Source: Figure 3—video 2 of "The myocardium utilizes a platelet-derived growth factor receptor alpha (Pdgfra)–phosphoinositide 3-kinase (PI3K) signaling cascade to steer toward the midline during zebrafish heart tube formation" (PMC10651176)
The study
In zebrafish embryos, heart muscle (myocardial) precursors arise as two populations, one on each side of the embryo, which normally come together at the midline (cardiac fusion). The authors block phosphoinositide 3-kinase (PI3K) signalling and test what it does in this process.

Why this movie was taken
It is the inhibitor-treated half of a pair; the other movie shows a control embryo given DMSO only. This live embryo was kept in 20 µM LY294002 (LY), a PI3K inhibitor, from bud stage. Tg(myl7:egfp) labels myocardial cells green. Panel A: eGFP; panel B: tracks of selected cells (white lines); panel C: tracks over eGFP. Each frame is a 3D reconstruction of confocal slices, taken about every 4.5 min for about 2.5 hr from the 14-somite stage; the printed clock is h:min:s. Embryo drift was corrected using the notochord tip. There is no scale bar; the caption does not state orientation, but the paper's related views are dorsal with anterior to the top.

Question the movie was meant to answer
How do myocardial cells move, in what direction and how far, when PI3K is inhibited?

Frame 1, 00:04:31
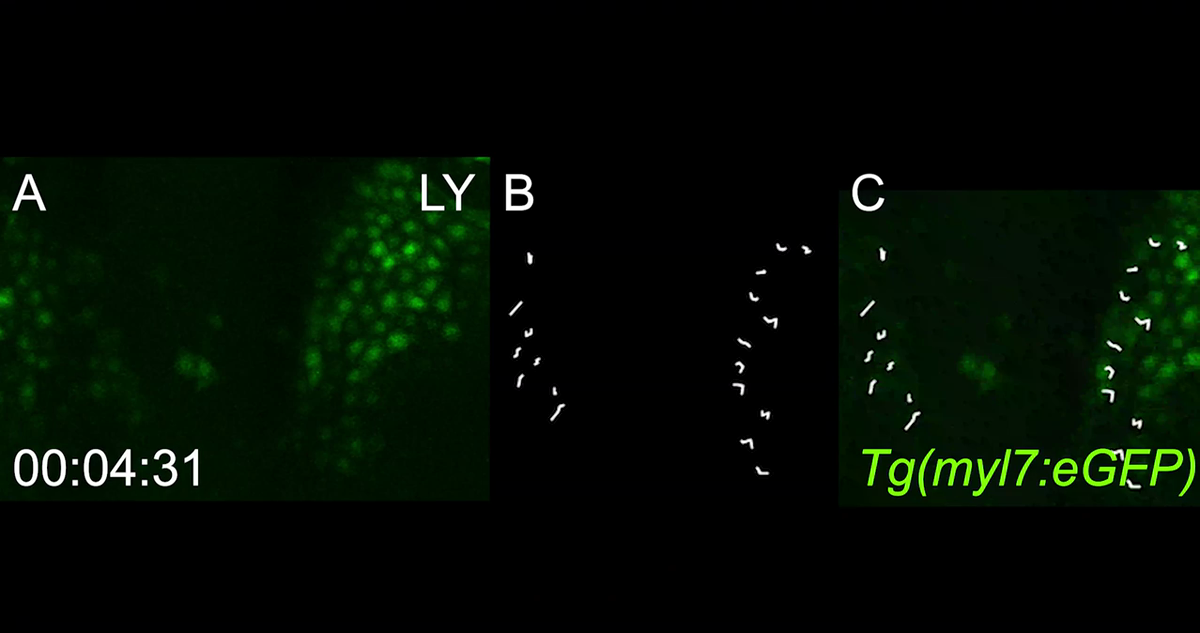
The embryo's heart muscle precursors are still two separate populations, one on each side of the midline. The myl7 reporter marks them as differentiating cardiomyocytes, so several hours in LY have not blocked myocardial identity here. A wide gap with little reporter separates them, holding only a small, faint cluster whose identity is uncertain. Unfused sheets are expected at about 14 somites, so the gap alone is not yet a defect.

In other zebrafish work, these cells form cohesive epithelial sheets in the anterior lateral plate mesoderm. They move collectively toward the midline, in close association with the endoderm and fibronectin-rich matrix, then merge into a ring that becomes the heart tube. PI3K makes PIP3 at the plasma membrane, which in many migrating cells helps bias actin protrusions toward the leading side. The experiment asks whether myocardial cells need this signalling to move medially, to keep a steady heading, or to move efficiently at all.

The tracked cells, mostly along each sheet's medial edge, have so far made only short, often bent steps without a common heading. These paths cover too little time to separate poor guidance from ordinary jitter or tracking error. The right-hand population is brighter, but the left is partly cropped, so that difference says little about differentiation.

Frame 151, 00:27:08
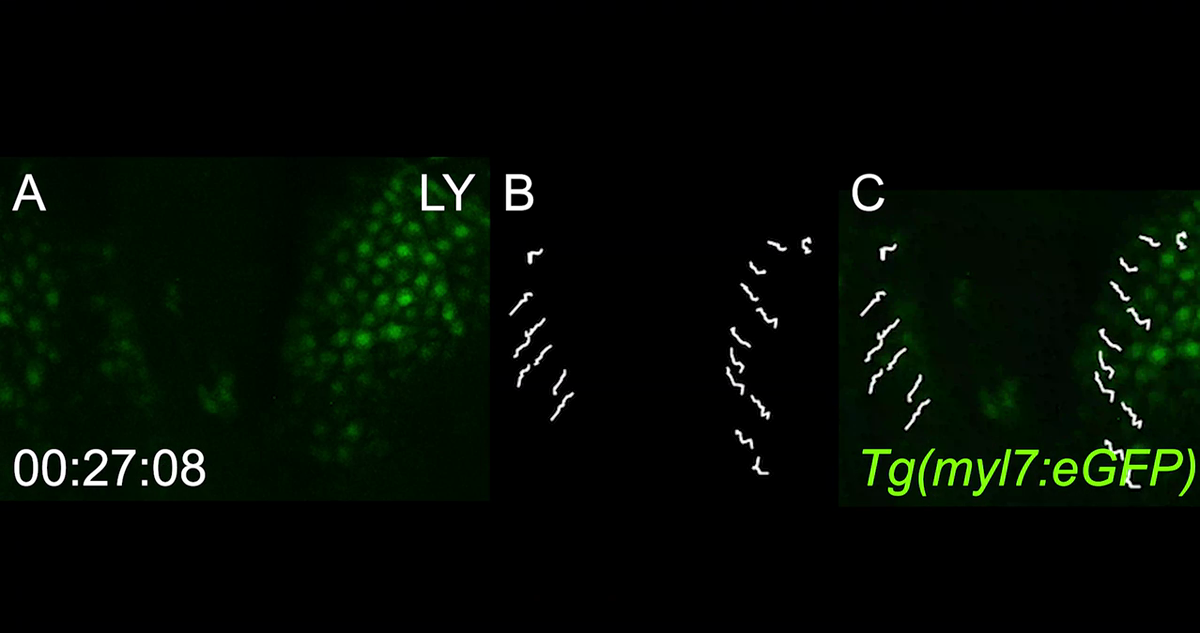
The myocardial cells on both sides now share a heading, which was unclear in the first few minutes. Most tracks extend diagonally, toward the midline and anteriorly, with left and right paths roughly mirroring each other. PI3K inhibition has therefore not abolished medial movement or side-specific directional bias here. Neighbours keep similar paths and order, consistent with sheets moving as coherent tissue.

Progress is modest, however: tracked cells have moved only about one cell spacing in 23 minutes, paths remain kinked, and the most anterior right-hand cells gain little ground. A wide gap persists. In the paired DMSO embryo the tracked cells of the two sides approach each other about twice as fast over the same minutes, with little net anterior shift. The slow approach and strong anterior component are therefore probably part of the LY response, although this compares single embryos. Inefficient traction or a weak medial cue could produce it.

The faint midline cluster shifts posteriorly, against the sheets' anterior motion, so it is probably separate from them. This opposing motion also argues against uniform drift as the source of the tracks.

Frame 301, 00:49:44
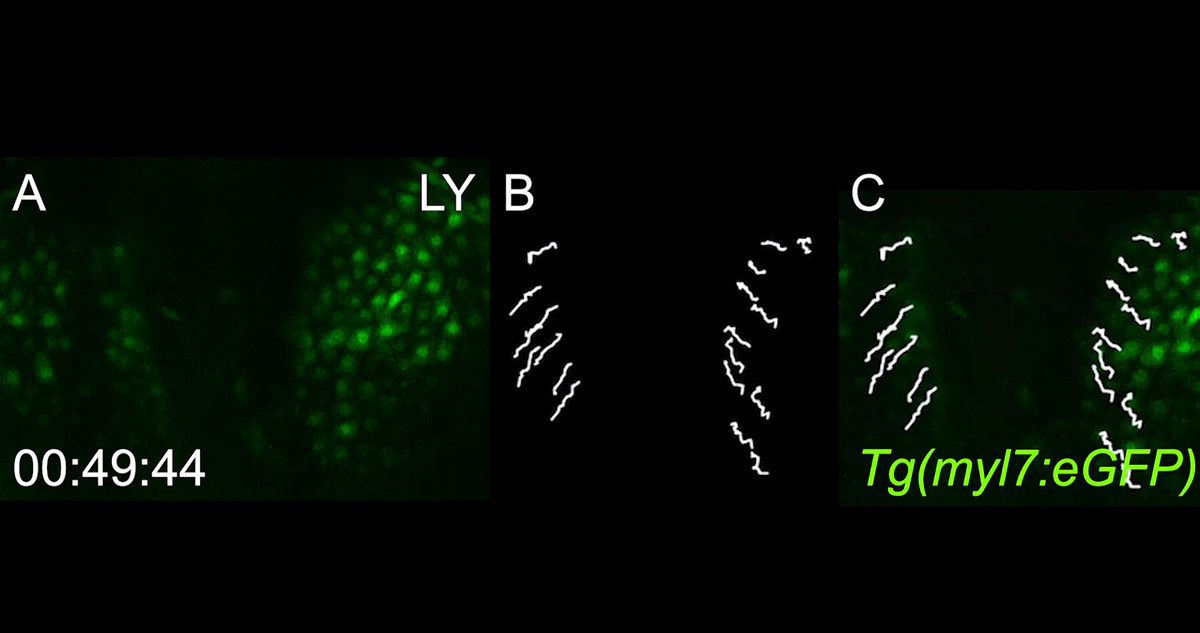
The myocardial sheets are still converging, but unevenly. Left-hand cells keep adding to their medial and anterior paths, by about 0.8 cell spacing on average, and the most anterior one has turned more directly toward the midline. Most right-hand cells add little: several paths bend or double back. The two most anterior right-hand cells gain about a third to a half of a cell spacing medially, while posterior ones move mainly anteriorly. Heading thus persists under PI3K inhibition, while net progress on the right has weakened since the first 27 minutes.

The left-right difference may not be biological, because a small leftover sideways drift would lengthen one side's paths and shorten the other's. The distance between the sheets is immune to that. It narrows by a little under one cell spacing, nearly as fast as before, so convergence as a whole has not yet stalled. Cells that step without gaining ground could reflect unstable protrusions or poor traction, but the tracks cannot tell these apart.

The sheets keep their neighbour order, and no tracked cell breaks away. The midline cluster continues posteriorly, elongates and fades without joining either sheet, perhaps by leaving the imaged depth, which supports its being separate tissue.

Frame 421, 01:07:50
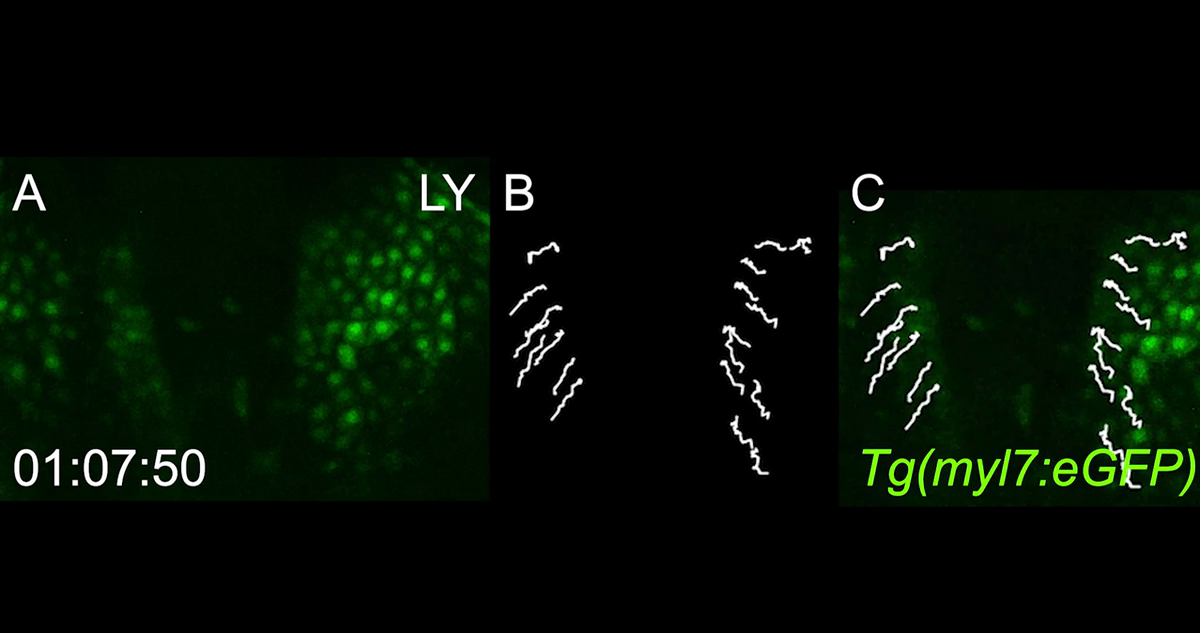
The myocardial sheets now approach each other at about half their earlier rate, roughly 0.2 cell spacing per 10 minutes, so this is a slowdown rather than an arrest. The most anterior right-hand cells keep extending their paths toward the midline, by about half a spacing each. The most lateral of them had looped with little net gain at first, so its delay was not a permanent inability to move under LY. Most other tracks lengthen little in 18 minutes. Left-hand cells creep medially and anteriorly, and the more posterior right-hand cells make small, bent, mainly anterior steps, leaving the gap wide.

The two sides now advance about equally, mainly because the left has slowed, so the right sheet is not consistently the poorer one. Residual drift could contribute, but the posterior right-hand cells do not share the anterior cells' medial shift, so drift alone is unlikely to explain it.

Tracked neighbours remain ordered, so cohesion appears intact while net displacement is small. Short-lived or poorly oriented protrusions after PI3K loss could produce this, though protrusions are not resolved. Sparse, elongated labelled cells in the gap shift individually and do not bridge the sheets; their identity remains uncertain.

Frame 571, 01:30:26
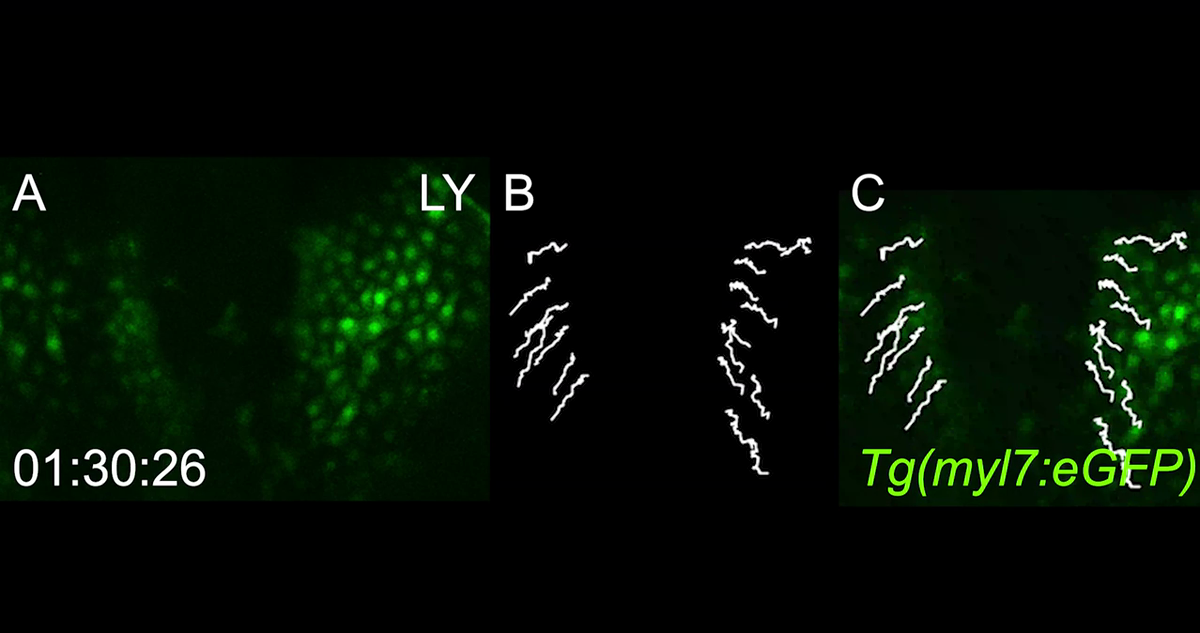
The myocardial sheets are still creeping toward each other at the same slow rate. Paths lengthen slightly on both sides, medially and anteriorly on the left, and mainly medially among the anterior right-hand cells. The most anterior right-hand cells again gain most, about half a cell spacing. Most others gain less over 23 minutes, and some steps are close to tracking jitter. Because the left and right medial gains oppose each other, uniform drift cannot explain the narrowing.

The cells thus still respond to a medial bias under LY, but convert it into little displacement. Unstable protrusions or weak traction remain plausible, as does poor support from the underlying endoderm or matrix, since LY bathes the whole embryo.

One bright, untracked cell in the posterior right sheet behaves differently. It becomes star-shaped and irregular, and shifts more than one cell spacing laterally and posteriorly past rounder neighbours that barely move. It is therefore motile and not held in the sheet's order. It may not be a cardiomyocyte, since other work with this reporter also marks labelled cells that are not (PMC5298878). Within the still-open gap, faint, irregular cells appear and shift without bridging the sheets, consistent with a separate, unidentified population.

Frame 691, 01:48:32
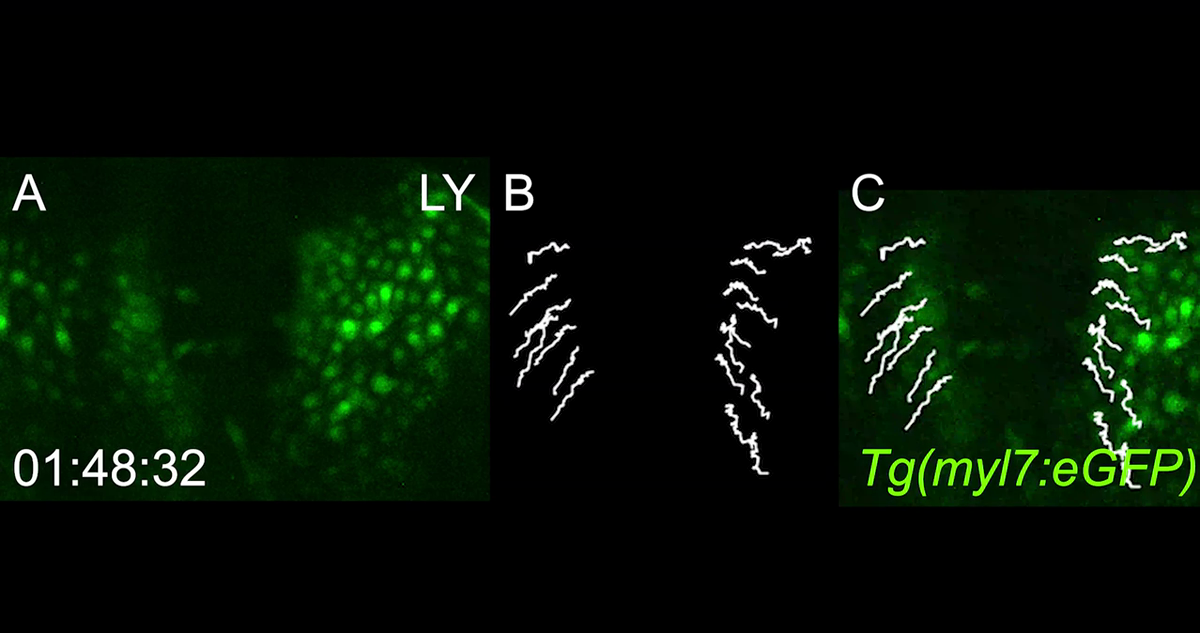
The myocardial sheets converge slightly faster than in the previous 40 minutes, at about 0.3 cell spacing per 10 minutes, but do not regain their early pace late in the LY treatment. Left-hand paths gain a little medially and anteriorly, and several right-hand cells behind the most anterior one creep medially. The most anterior right-hand cell hardly advances now, while its lateral neighbour gains about half a spacing. The lead thus keeps passing between cells, suggesting intermittent traction or unstable protrusions rather than one immobile region, although some steps approach tracking error.

Within the right sheet, most bright cells largely keep their neighbours. The irregular posterior cell instead lengthens, then becomes compact, and shifts more than one spacing posteriorly and laterally, again out of step with the sheet. Its shape change therefore goes with real movement, but not toward the midline.

In the gap, faint, irregular cells appear near the left sheet, one stretched crosswise, changing faster than the myocardial cells. Their loose arrangement again suggests a separate population. The final frame's brighter background makes increased myl7 expression an unsafe reading.

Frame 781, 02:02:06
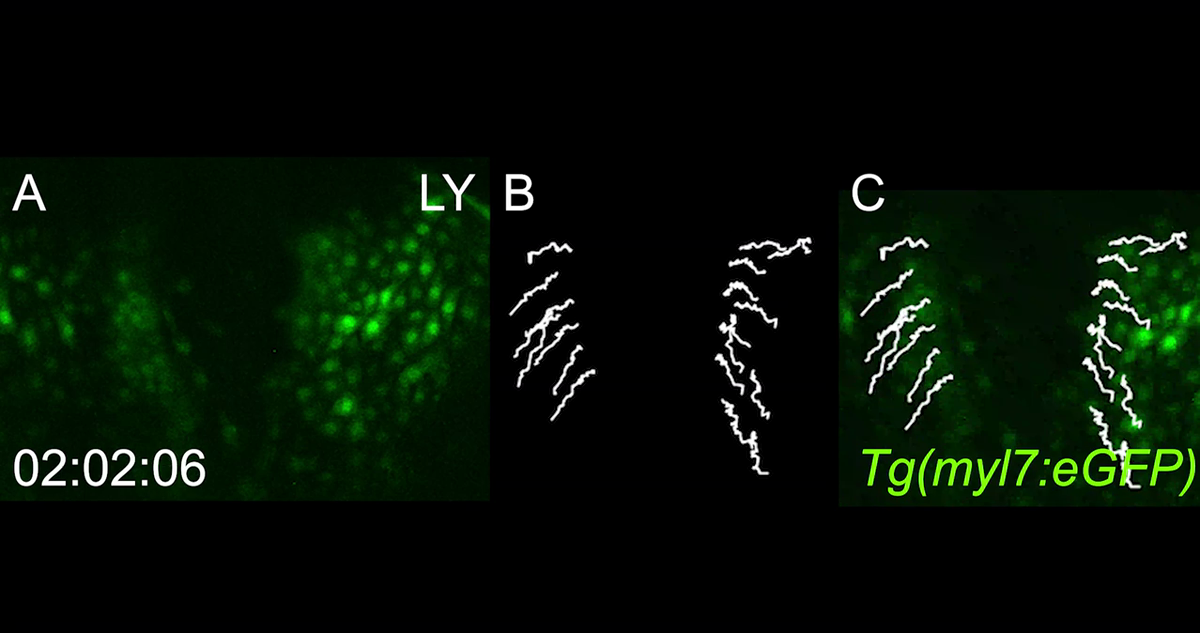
The myocardial sheets still converge only marginally under LY. The most anterior right-hand cell resumes a medial advance, gaining about a third of a cell spacing in 13 minutes, and left-hand paths lengthen by still less, near tracking error. The wide gap persists after two hours.

Within the right sheet, several bright cells become more elongated while keeping their neighbours. Much of this appears in the first few minutes and persists, with long axes running obliquely from anterior-lateral to posterior-medial. That axis lies across the medial-anterior heading of many nearby tracks, so these cells do not look as if they are reaching toward the midline. The shared orientation points to tension or squeezing across the tissue more than independent crawling, though slight sample motion during scanning could exaggerate it.

The irregular posterior cell is an exception: it moves laterally by nearly two spacings past rounder neighbours, and comes to overlap a fainter cell near the sheet's lateral border. It is heading away from the midline while the sheets creep toward it. In the gap, the crosswise cell loses its stretched form, and small compact or slender cells now lie against the left sheet's medial edge without bridging the gap.

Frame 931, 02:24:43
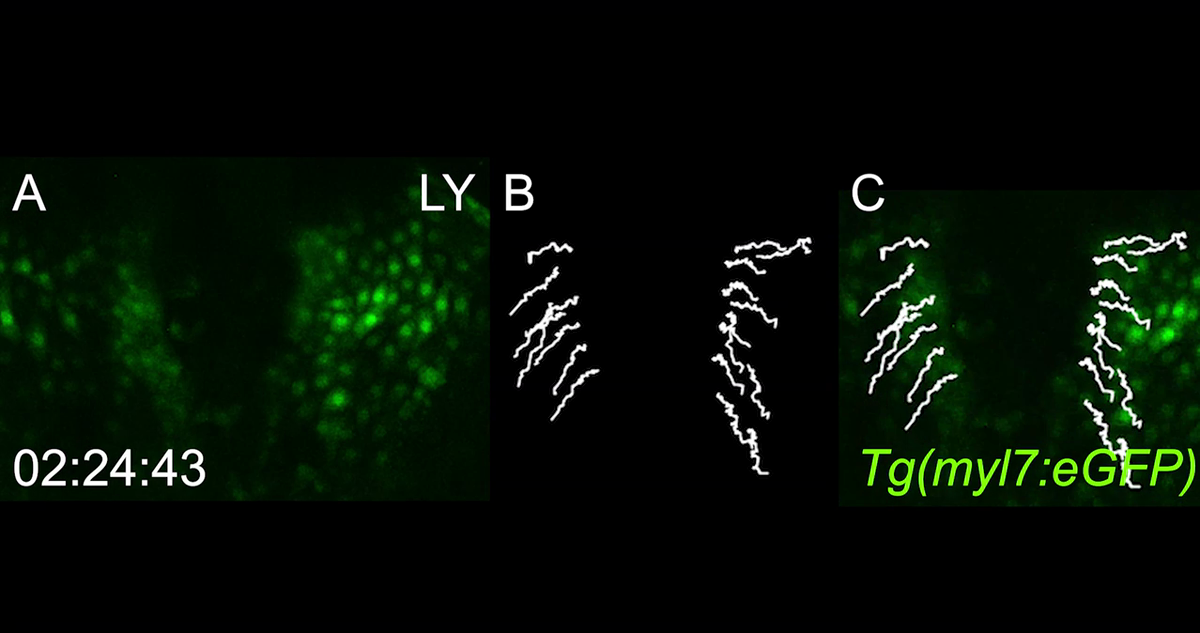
The myocardial sheets are still unfused after nearly two and a half hours, and over these 23 minutes most paths barely lengthen. The clearest medial gain is by one of the two most anterior right-hand cells, about 0.7 cell spacing, with smaller, mainly anterior steps among posterior right-hand cells. Over the whole movie so far, most tracked cells have covered only about two to four cell spacings, and many right-hand cells, especially posteriorly, have moved more anteriorly than medially. In the paired DMSO embryo, cells gain about twice as much medially and hold closer to the medial axis, and the sheets have joined into a ring by now. LY-treated cells thus keep moving but gain little toward the midline, which fits poor steering together with weaker net advance.

The left sheet's medial edge bulges locally toward the gap, then looks more continuous. This may be slight advance or compaction, although a faint gap cell lies close beside it and could contribute by overlap.

Several right-hand cells stay stretched along the oblique axis for most of the interval, and only some look rounder at its end, so the degree of stretch fluctuates while its direction persists. The irregular cell, if it is the same one after its overlap, shifts about one more spacing laterally.

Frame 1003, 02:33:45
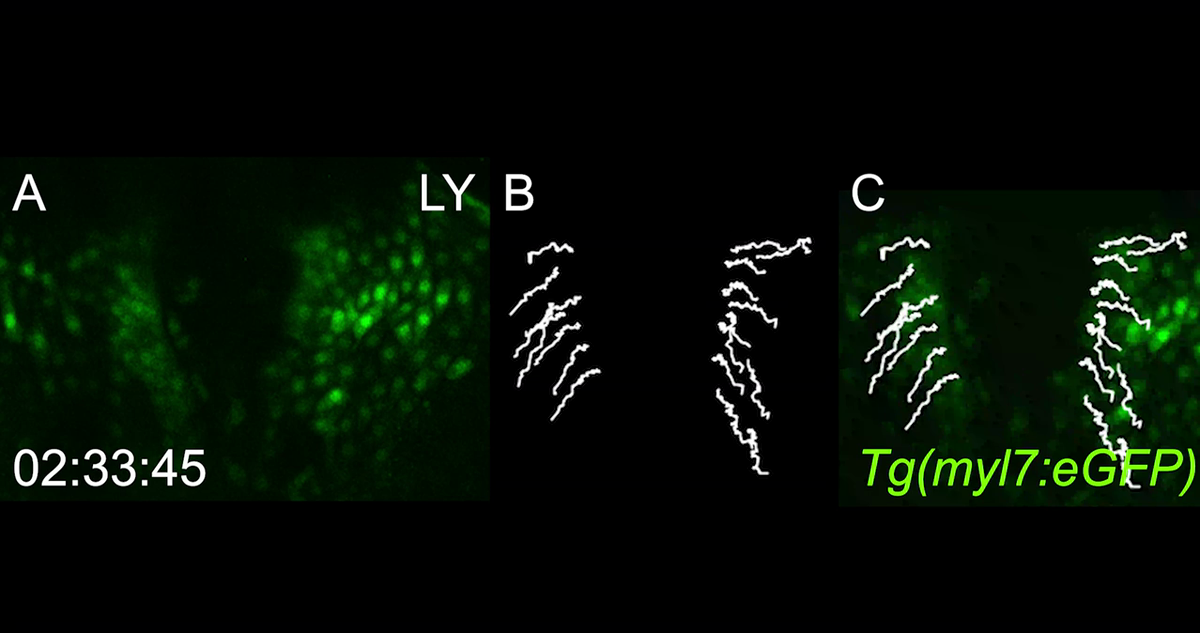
The myocardial cells are still changing shape, but the sheets gain almost no ground toward the midline. Most tracks are unchanged over nine minutes. The most anterior right-hand cell adds about a third of a cell spacing medially and a posterior one a short anterior step, and the gap remains open, wider anteriorly than posteriorly.

Several bright right-hand cells are again more elongated along the same anterior-lateral to posterior-medial axis, mostly in the last few minutes. The stretch thus varies in degree while keeping its direction. One of these cells trails a thin process posteriorly and medially, possibly a protrusion or a stretched contact. A shared axis still fits tissue tension, and scan motion could add to it.

The lateral-posterior cell goes from broad and irregular to a compact oval while shifting nearly two spacings laterally, unlike its neighbours, so uniform drift cannot explain it. This is faster than any tracked cell now moves, and directed away from the midline. Under LY, then, cells can still deform and at least one labelled cell can travel; what the sheets lack is sustained medial progress.

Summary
The heart muscle precursors form two myl7-expressing sheets that, in other zebrafish work, travel as cohesive epithelia beside endoderm and fibronectin-rich matrix to fuse at the midline. Here PI3K is inhibited. At 00:04 the sheets are apart and tracked cells share no clear heading. By 00:27 to 00:49 most paths run anteriorly and medially, roughly mirrored on the two sides, and the sheets close at about 0.4 cell spacing per 10 minutes. After 00:49 the rate halves and stays low, apart from a slight pick-up before 01:48. The most anterior right-hand cells keep advancing medially in turn, while posterior right-hand cells move mainly anteriorly. Tracked neighbours largely keep their order, so the tissue stays cohesive. One bright, irregular right-hand cell instead moves laterally past its neighbours from about 01:12. At 02:33 the sheets are closer but unfused. PI3K inhibition therefore leaves myocardial identity, motility and some medial bias in place, while medial advance stays small. The DMSO embryo has formed a ring by 02:24. Poor steering fits best, and the study's membrane movie reports that medially oriented protrusions are lacking in LY; weak traction or altered surrounding tissue could add to it.

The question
Under LY, myocardial cells move slowly along kinked paths, directed anteriorly and medially. Most cover about two to four cell spacings in 2.5 hours, of which only about two are medial, against about four medial spacings in the DMSO embryo. Median heading lies about 40 degrees off the medial axis under LY and about 20 degrees in DMSO. Under LY nearly all cells shift anteriorly; in DMSO, anterior cells shift posteriorly and posterior cells anteriorly, closing a ring. The tracks at 00:49, 01:30 and 02:33 show the LY paths best, and the open gap at 02:33 shows the outcome. Without a scale bar there is no absolute speed. Leftover sideways drift makes single-side comparisons unsafe, and one embryo per condition and one inhibitor cannot show specificity or cell autonomy.

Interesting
1. Left-hand posterior cells climb anteriorly and medially early, then their short later steps turn more medially, after about 01:05. Right-hand posterior cells in the DMSO embryo do the reverse, moving medially first and turning anteriorly later. Medial steering may be delayed rather than lost. Confidence is low to moderate, since these late steps are small and drift could contribute. Compare heading over time in several LY and DMSO embryos, and after inhibitor washout.

2. Dim, closely packed cells become more evident along both medial edges from about 01:07, beside brighter lateral cells. The DMSO embryo builds similar bands, which end up lining its ring, so this step seems to continue without fusion. They could be newly expressing myl7, or cells compacting; I am fairly sure of the pattern but unsure of the cause, because depth also affects brightness. Test with a ubiquitous nuclear label, depth-corrected intensity and density measurements.

3. A bright, shape-changing cell in the posterior right sheet travels laterally, about seven spacings by 02:33 if it is one cell throughout, while its neighbours drift medially. It may be a labelled non-myocardial cell, or a myocardial cell that has lost its place. Confidence is high for movement to about 01:57 and moderate afterwards, because it then overlaps a fainter cell. Test by photoconverting it and staining for myocardial and myeloid markers in LY and DMSO embryos. The oblique stretching of bright right-hand cells is less telling, since control cells are elongated to a similar degree.

